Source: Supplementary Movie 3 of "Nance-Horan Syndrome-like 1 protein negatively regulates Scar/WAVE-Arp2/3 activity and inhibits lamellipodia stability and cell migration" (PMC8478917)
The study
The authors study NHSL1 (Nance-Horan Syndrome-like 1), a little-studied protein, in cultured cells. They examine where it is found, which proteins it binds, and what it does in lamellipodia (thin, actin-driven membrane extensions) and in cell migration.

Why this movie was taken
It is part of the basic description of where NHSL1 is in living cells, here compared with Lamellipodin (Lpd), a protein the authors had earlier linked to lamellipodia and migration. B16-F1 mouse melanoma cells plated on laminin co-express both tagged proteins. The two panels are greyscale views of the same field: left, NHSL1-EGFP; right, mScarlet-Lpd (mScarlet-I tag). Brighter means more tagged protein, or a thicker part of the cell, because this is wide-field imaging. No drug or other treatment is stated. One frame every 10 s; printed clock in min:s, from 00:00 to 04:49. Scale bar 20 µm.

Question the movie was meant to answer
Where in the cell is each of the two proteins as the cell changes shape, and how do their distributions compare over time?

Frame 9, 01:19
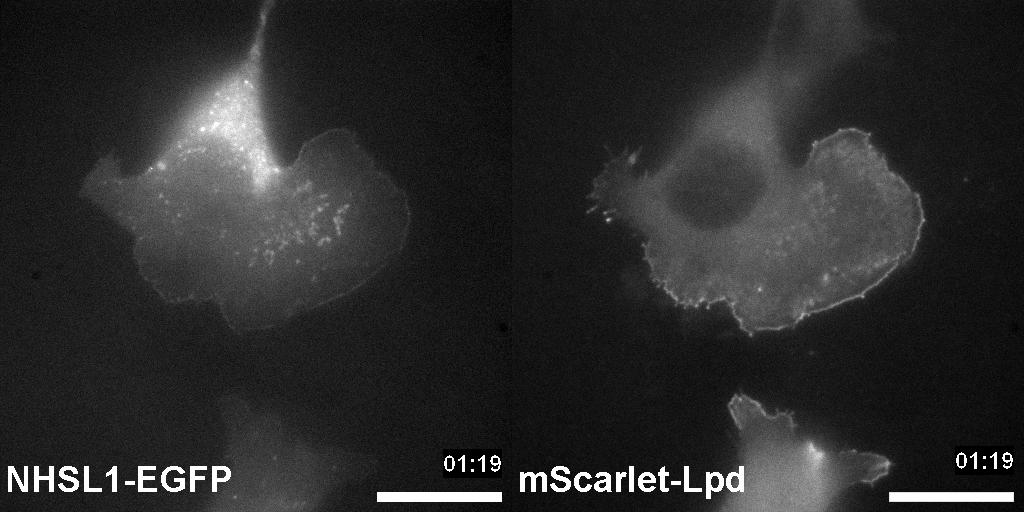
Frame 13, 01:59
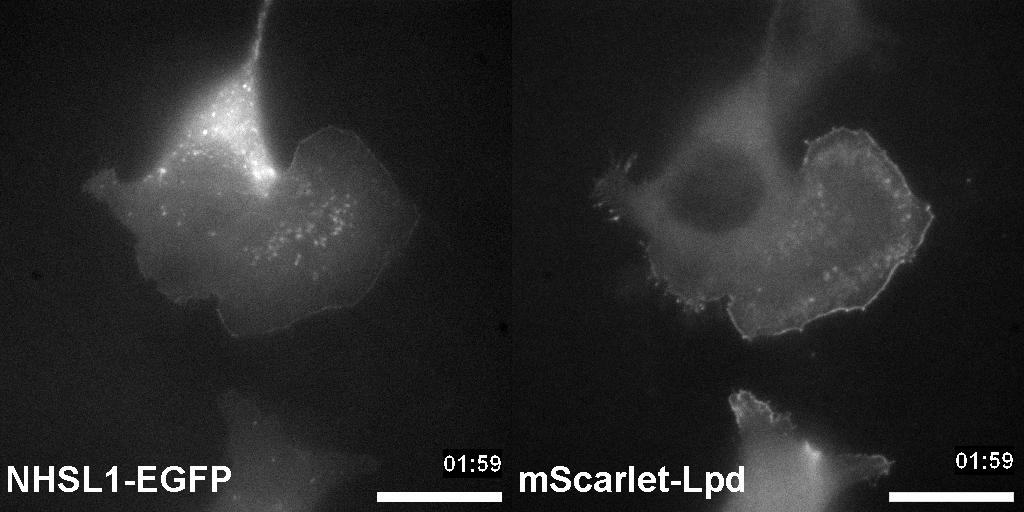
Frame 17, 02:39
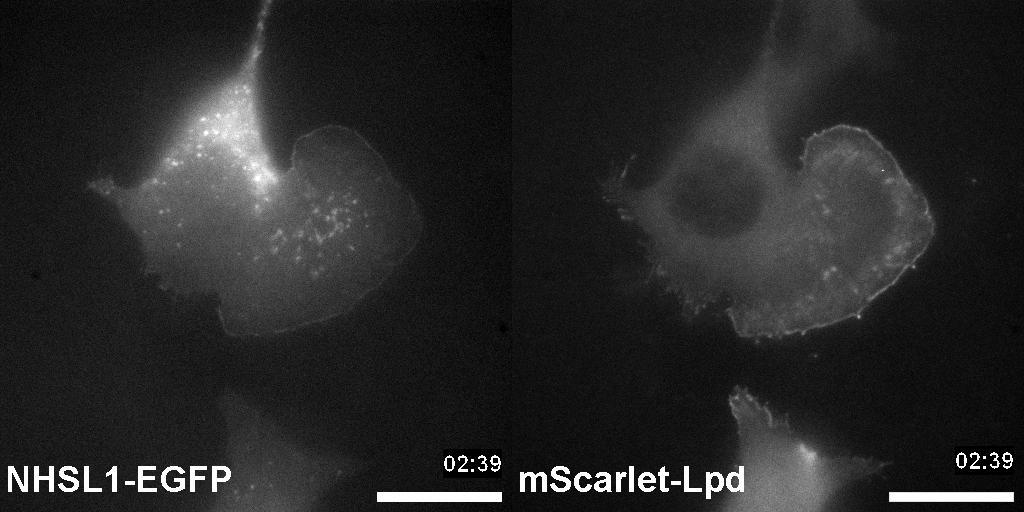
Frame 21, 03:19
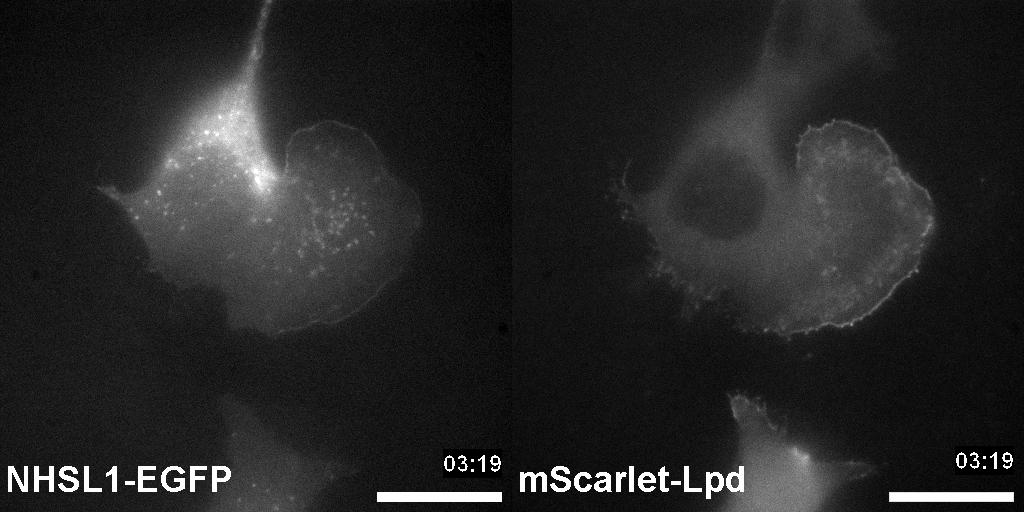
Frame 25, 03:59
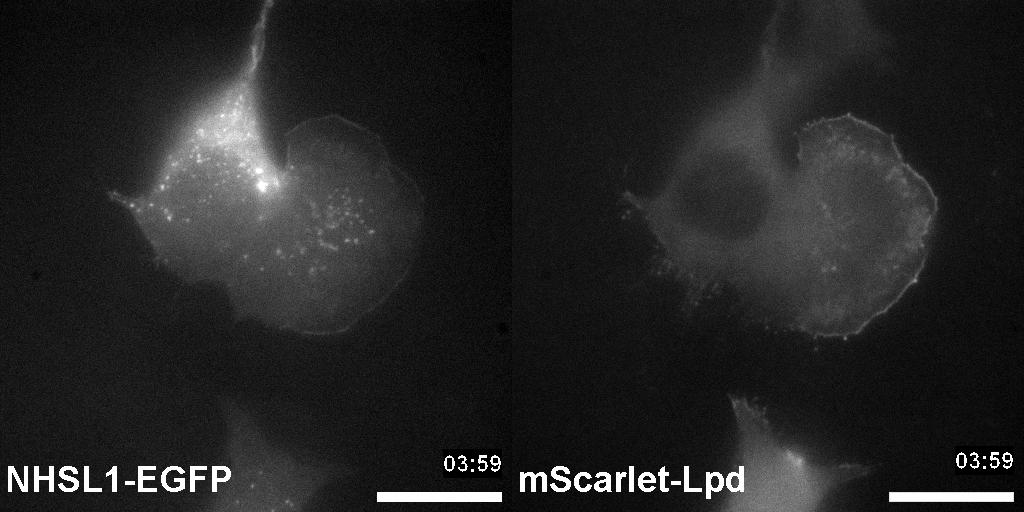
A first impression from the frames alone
Lpd stays on stationary tips after the sheet and NHSL1 have withdrawn. Frames: from about 00:59 the left lobe pulls back and leaves bright Lpd spots almost fixed on the substrate, still present at 04:49, with little or no matching NHSL1. Established: Lpd binds Ena/VASP proteins, which associate with filament bundle tips. Inference: Lpd is retained on anchored retraction fibres or bundle tips while NHSL1 depends on an active lamellipodial edge. This is the clearest spatial separation of the two proteins at the cell margin, although weaker NHSL1 signal could hide a small amount.

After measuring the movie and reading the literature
A few left-behind Lamellipodin spots carry little NHSL1
In one melanoma cell whose left lobe pulls back, a small cluster of Lamellipodin-rich spots is dragged inward, stops and stays behind with roughly half the NHSL1 expected from the active edge, but other retraction fibres do contain NHSL1, so this is not a general rule.

What is missing comes first. No volume, actin or adhesion marker was imaged with Lpd, no second Lpd cell exists among the movies, and error per spot, brightness matching of the early cluster and bleaching correction were not run. Everything about Lpd below is one cell, one lobe, three persistent sites.

Seen: as the left lobe withdraws, compact Lamellipodin (Lpd) spots remain outside it to the last frame. They are not stationary from 00:59. The brightest lower spot slides about 2.8 um inward between frames 7 and 17, then holds within 1-2 pixels to frame 30; an upper one slides until frame 22. Because they trace back to the attached edge, they did not begin as debris. Slide-then-stop suggests substrate-linked tips or adhesions; that is inference.

Measured: NHSL1/Lpd is 0.053±0.010 in the lower-left cluster and 0.059±0.018 in its later A/B remnant, against 0.10-0.11 in active right-rim puncta. The deficit is about twofold and 2-2.6 standard errors, which are optimistic because frames of the same spots repeat. The third site, C, is 0.065±0.041 and cannot be told from the rim. NHSL1 is not shown to be absent: A is 32.5±9.3, empty-field spread 17. The ratio is already low by frames 2-5, so Lpd clustering may explain it as well as departure of NHSL1 does.

Against the first reader's rule: in the same cell, lower retraction fibres have 0.159±0.023 and upper spikes 0.194±0.035, at or above rim, though both lie near the sheet, and C's precursor within the upper spikes shows no clear NHSL1. In Supplementary Movie 6, one fibre in one cell keeps NHSL1 for about four minutes, at or above rim level (7.2 against 7.0 at frame 28; 10.1 against 4.4 at frame 43), with Abi1 in similar proportion. That may be fibre volume, but it shows NHSL1 can stay on a fibre. Movies 1 and 2 show NHSL1 in withdrawing spikes or tails by eye; the Movie 2 tail also contains free mScarlet.

The source shows only this cell's first time point, with a right-rim inset (Supplementary Fig. 1e), and describes colocalisation during protrusion. A referee asked about retraction; the authors deferred. Nearest known work: Lpd follows MYO10 at filopodia tips throughout their life (PMC10022686). What is left as new is a lower NHSL1/Lpd ratio at one small group of tips, cause untested.

Verdict: partly confirmed; known kind of Lpd behaviour; the general NHSL1 rule is contradicted.

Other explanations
1) First reader's rule: NHSL1 needs an active edge and leaves all retraction fibres. For: low A/B ratio; authors' statement that NHSL1 localised only to protruding lamellipodia. Against: lower fibres 0.159 and the SM6 fibre. Probability as a general rule 0.1.
2) Detection limit or noise: NHSL1 is really at the rim ratio. For: A is slightly positive, C overlaps rim, errors are optimistic. Against: lower-left 0.053±0.010 and brightness-matched A/B 0.059±0.018, against rim 0.10-0.11. 0.25.
3) Volume: the NHSL1 rim partly reports cell thickness, which tips lack. For: widefield, cytoplasmic NHSL1. In the SM6 fibre NHSL1 and Abi1 keep about the rim proportion (f43: 10.1/6.2 against 4.4/2.5), as a filled fibre or membrane fold would. Against: the authors' mScarlet subtraction leaves a rim, though tips were not tested. 0.35, compatible with the best explanation.
4) Shed remnants or migrasome-like bodies in the last frames. For: no visible link at f27-30. Against: they trace back to the attached edge. 0.2.
5) Drift, misregistration, splice. Against: spots fixed f17-30 while the cell moves; 1 px offset corrected. 0.03.

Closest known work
Nearest: PMC10022686 (opened, passages). Lpd/RAPH1 follows MYO10 puncta at filopodia tips throughout the filopodial life cycle in U2-OS. Same: lasting Lpd tip complex. Left as new: only the lower NHSL1/Lpd ratio at a few left-behind spots in one cell.
PMC4589889 (opened, passages): MRL-talin-integrin complex with endogenous Lpd at cell edge and actin bundle tips. Differs: protrusive, no NHSL1.
PMC4543927 (opened, passages): Lpd clusters VASP and tethers it to actin; B16F1 leading edge. Differs: no stranded tips in the passages read.
PMC10047565 (opened, passages): cites Lpd and MYO10 in VASP clustering at microspike tips; the cited PNAS 2023 paper was not found by search, so not opened.
PMC10397319 and PMC10272187 (not opened, abstracts): migrasome sites on retraction fibres; NHSL1 in a WAVE Shell Complex at the lamellipodial edge.
PMC8478917: source.

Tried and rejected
Left-lobe rim line profiles: unstable, ratios from -0.46 to +0.10; not used, so the rim control is the right rim rather than the same lobe's edge. The left outer rim at f1-5 gave 0.222±0.028 without background correction, edge-contaminated.
Right-rim line profiles: 0.12-0.17 at f19-29, but 0.03-0.08 with large errors in several earlier frames; a weakness for the rim reference.
Aperture photometry of B: negative, edge halo. Strict absence of NHSL1: not shown.
General loss from retraction fibres: contradicted by 1 fibre in SM6. Caveats: Abi1 is there too, so specific retention of NHSL1 is not shown either, and the fibre starts at rim level (7.2 against 7.0, f28).
Phase correlation follows the cell, not the stage.
Needed but not run, no calls left: per-spot (not per-frame) error, brightness-matched rim puncta for the early cluster, bleaching correction. Cannot be run here: a volume marker with Lpd, a second Lpd cell.

